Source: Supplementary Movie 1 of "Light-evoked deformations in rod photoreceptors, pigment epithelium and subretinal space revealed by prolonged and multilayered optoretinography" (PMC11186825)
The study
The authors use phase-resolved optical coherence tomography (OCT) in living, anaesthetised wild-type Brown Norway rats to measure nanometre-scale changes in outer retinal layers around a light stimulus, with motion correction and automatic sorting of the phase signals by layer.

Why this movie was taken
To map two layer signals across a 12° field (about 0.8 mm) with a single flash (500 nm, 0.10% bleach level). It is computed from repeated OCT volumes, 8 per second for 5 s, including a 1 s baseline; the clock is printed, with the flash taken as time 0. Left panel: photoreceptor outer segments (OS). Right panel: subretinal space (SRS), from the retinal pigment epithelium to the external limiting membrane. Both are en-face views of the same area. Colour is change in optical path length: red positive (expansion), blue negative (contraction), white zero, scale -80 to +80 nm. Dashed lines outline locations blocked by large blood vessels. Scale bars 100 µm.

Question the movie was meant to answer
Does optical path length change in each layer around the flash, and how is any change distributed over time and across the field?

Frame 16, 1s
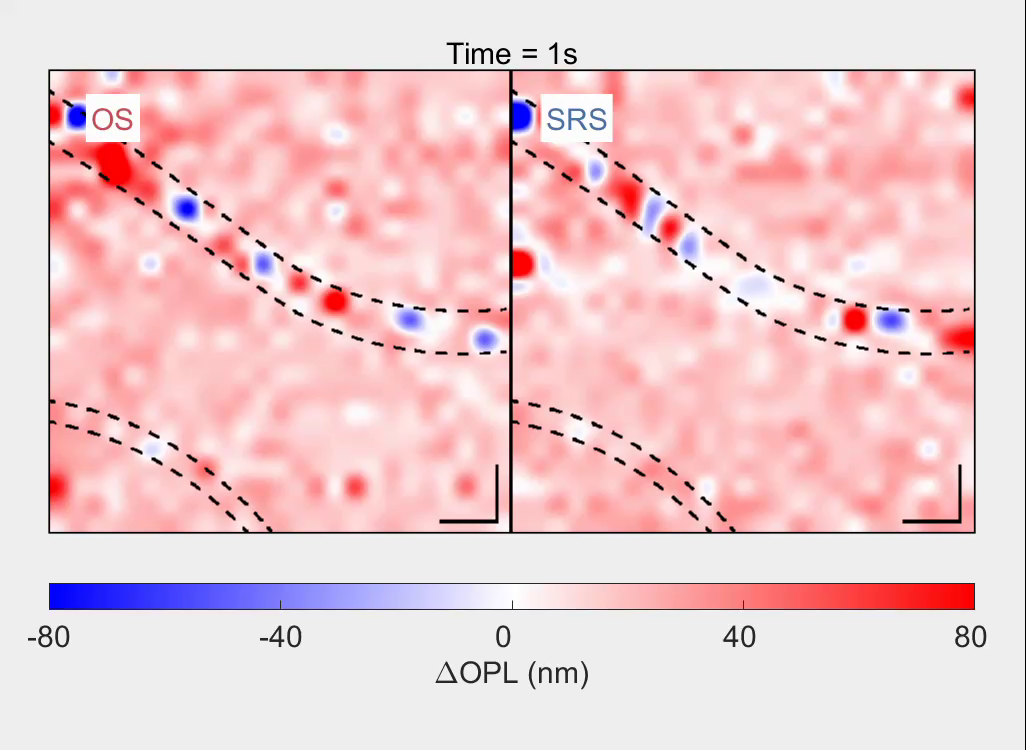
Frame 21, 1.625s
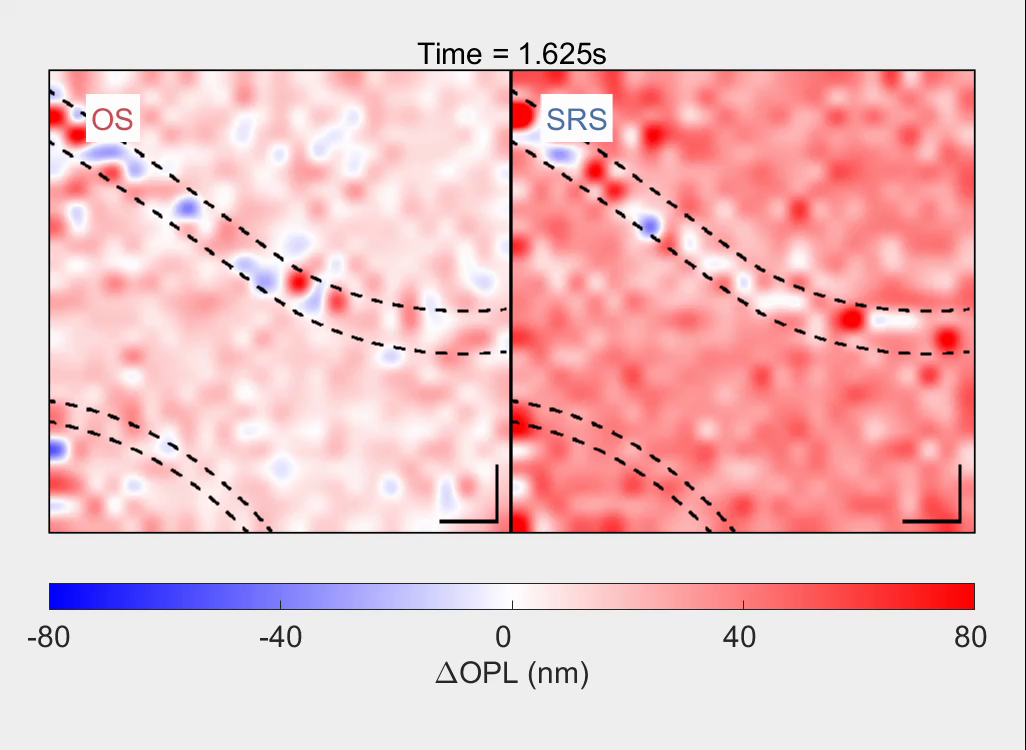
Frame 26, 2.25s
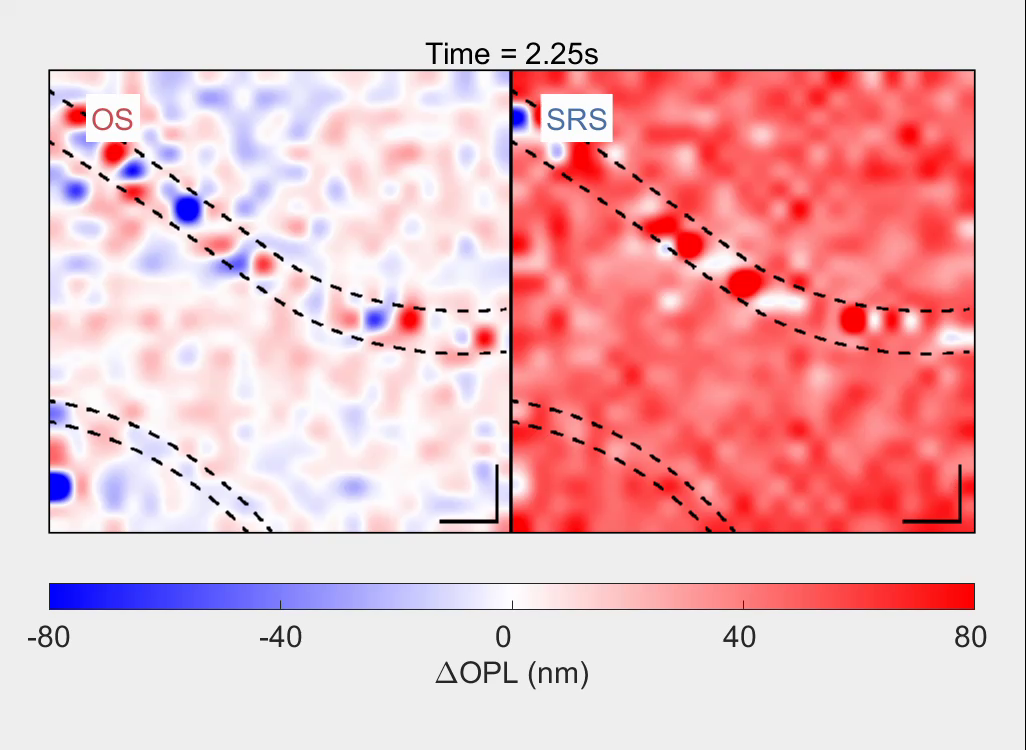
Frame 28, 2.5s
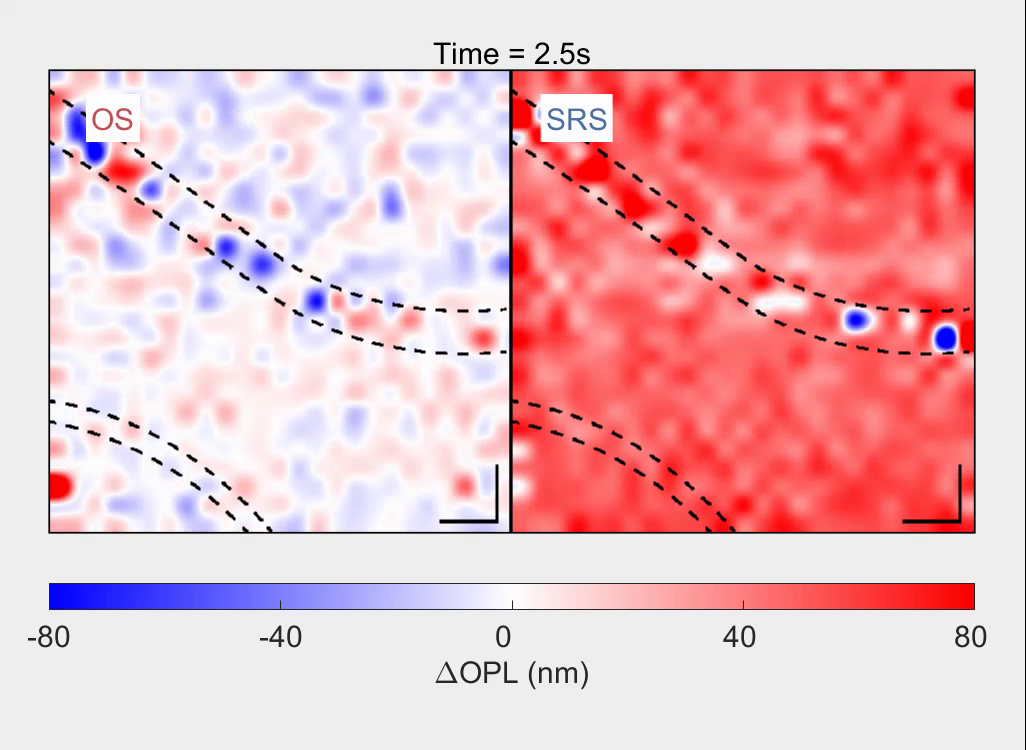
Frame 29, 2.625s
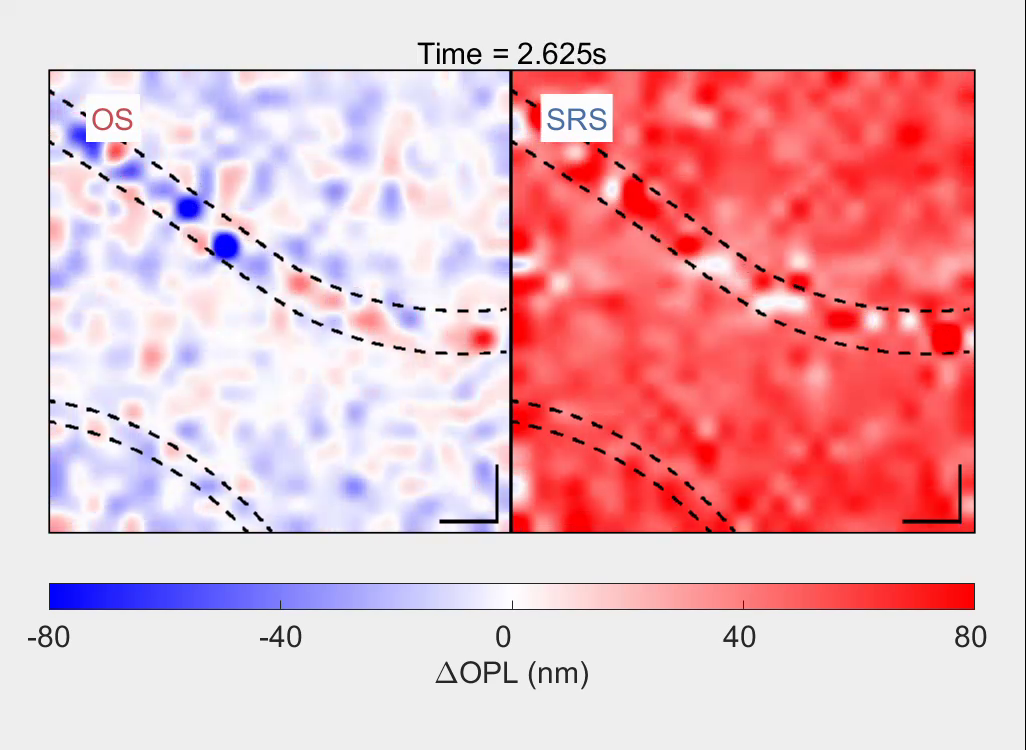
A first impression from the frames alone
Outer segments pass straight through their dark length and settle below it by nearly the size of the early swelling. Seen: after the plateau near 20 nm the OS falls at a nearly constant rate, crosses zero at about 2.5 s without slowing and levels near -15 nm over more than nine tenths of the field. Simple recovery of an osmotic swelling should slow toward zero. Rods are probably still saturated at this bleach (established for strong flashes in mice). This suggests a second, opposing process such as water loss, compression by the expanding surroundings or an index change.

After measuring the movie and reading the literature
Rod tips shrink below dark length after flash
After a flash, the light-sensing ends of rat rods swell by about 20 nm, then from about 2.4 s measure shorter than in the dark, by about 15 nm; this is real in the one recording shown, and the paper itself reports and discusses it.

Rods swell slightly when light activates them, and one would expect them to relax to their dark length. The first reader noticed that here they go further. That is correct for this one recording. Outside the vessels the outer segments rise to 19.9 nm at 0.625 s, cross zero at about 2.4-2.5 s and stand at -16 nm at 4 s. All 69 of 69 tiles end below zero and 62 of 69 by more than three baseline SDs. Baseline drift has the opposite sign and colour saturation is negligible in this layer.

Two details need narrowing. The fall is not constant: it quickens around the crossing in 62 of 69 tiles and slows afterwards in 64. And levelling is not shown, since 43 of 69 tiles still slope down in the last half second. What does hold is that a simple decay to zero is clearly worse in every tile. The undershoot is 0.81 of the early swelling at the median, but with a wide spread.

The paper already has this. It describes a negative overshoot after 2.5 s, a trough near 10 s and recovery within 30 s, and its Discussion calls the undershoot 'another interesting finding'. Figures 2d, 3c, 4a and 6a plot it and Figure 5 maps it. The authors suggest water leaving as osmolytes rebind, with slight compression as the subretinal space expands, close to the reader's own proposal.

Could it be an artefact? Pixels are sorted by trace shape over the same window, which could exaggerate a late fall; unsorted pixels of this recording are not available. Against that, a band chosen by depth also dips in Figure 1d, contamination by the slow expansion would push the signal up, and unstimulated traces show no response pattern.

The cause is untested. Outer segment and subretinal signals mirror each other in time, even after detrending (r = -0.70), but only weakly from tile to tile (rho -0.24), and early swelling does not predict the undershoot. Local compression is therefore not shown. What is left beyond the paper is a question of timing: the fall has begun by about 1 s in 52 of 69 tiles, when modelling of mouse rods suggests saturation (plus inference), which fits poorly with transduction shutting off. A later rodent study mentions loss of dark current as a way to shrink rods, after much stronger flashes. Nothing here decides it. The observation is real and already reported.

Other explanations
1. Deactivation only: G-protein subunits rebind and osmotic pressure is restored. For: the authors' suggestion. Against: alone it should stop at zero, yet 69 of 69 tiles go below. About 0.12 alone.

2. Sorting bias or leakage between layers. For: OS pixels are classified by trace shape over this same window, the first component falls late (Supplementary Fig 3d) and phase decorrelates with time, so falling traces could be favoured; the test (unsorted pixels of this recording) cannot be run. Against: SRS/RPE leakage would push OS positive; the red band in Fig 1d, chosen by depth, also dips below zero. About 0.17 as the main cause, and some inflation of size is possible.

3. Drift or filter edge. Against: drift has the wrong sign, no-flash traces show no response pattern, and the long record reverses by about 30 s. About 0.03.

4. Wrong reference layer. Against: an IS/OS error would move OS and Type-II together, but they diverge. Fig 1c with BrM as reference agrees, though it is not fully independent. About 0.03.

5. Refractive-index change without length change. OPL cannot separate the two; untested. About 0.05.

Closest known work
Nearest: PMC11186825 (the source, opened): same undershoot, same preparation, similar water/compression account. Left as new: only the timing question against rod saturation, which is inference.

PMC12775420 (opened by keyword): rodent rods bleached above 11.5% show a secondary OS contraction peaking at 5-15 s; mentions that reduced dark current could shrink the rod OS and calls the mechanism open. Differs: far stronger flashes, and no preceding swelling at those levels.

PMC13274775 (opened by keyword): describes the source paper's elongation-contraction-elongation and likens it to human rods and cones. Differs: human, 125 ms scans.

PMC11770343 (opened by keyword): OS shrinkage with subretinal expansion in light-adapted humans; steady light, structural OCT.

PMC11848411 (opened by keyword): rod elongation in mice and a PDE6 hypothesis; no undershoot in the passages returned.

PMC7014685 (opened by keyword): saturation model only.

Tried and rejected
As causes: display saturation, near-duplicate frames, baseline drift, vessel/edge/half-field origin. Decay to zero: best model in 0 of 69 tiles. Early swelling predicting undershoot (rho 0.09) and a tight spatial OS-SRS mirror (rho -0.24, p = 0.05): not found. Fall against early swelling (rho 0.28, p = 0.02) is not used, as the two share a term. Constant rate and a proven plateau: both dropped from the reader's description.

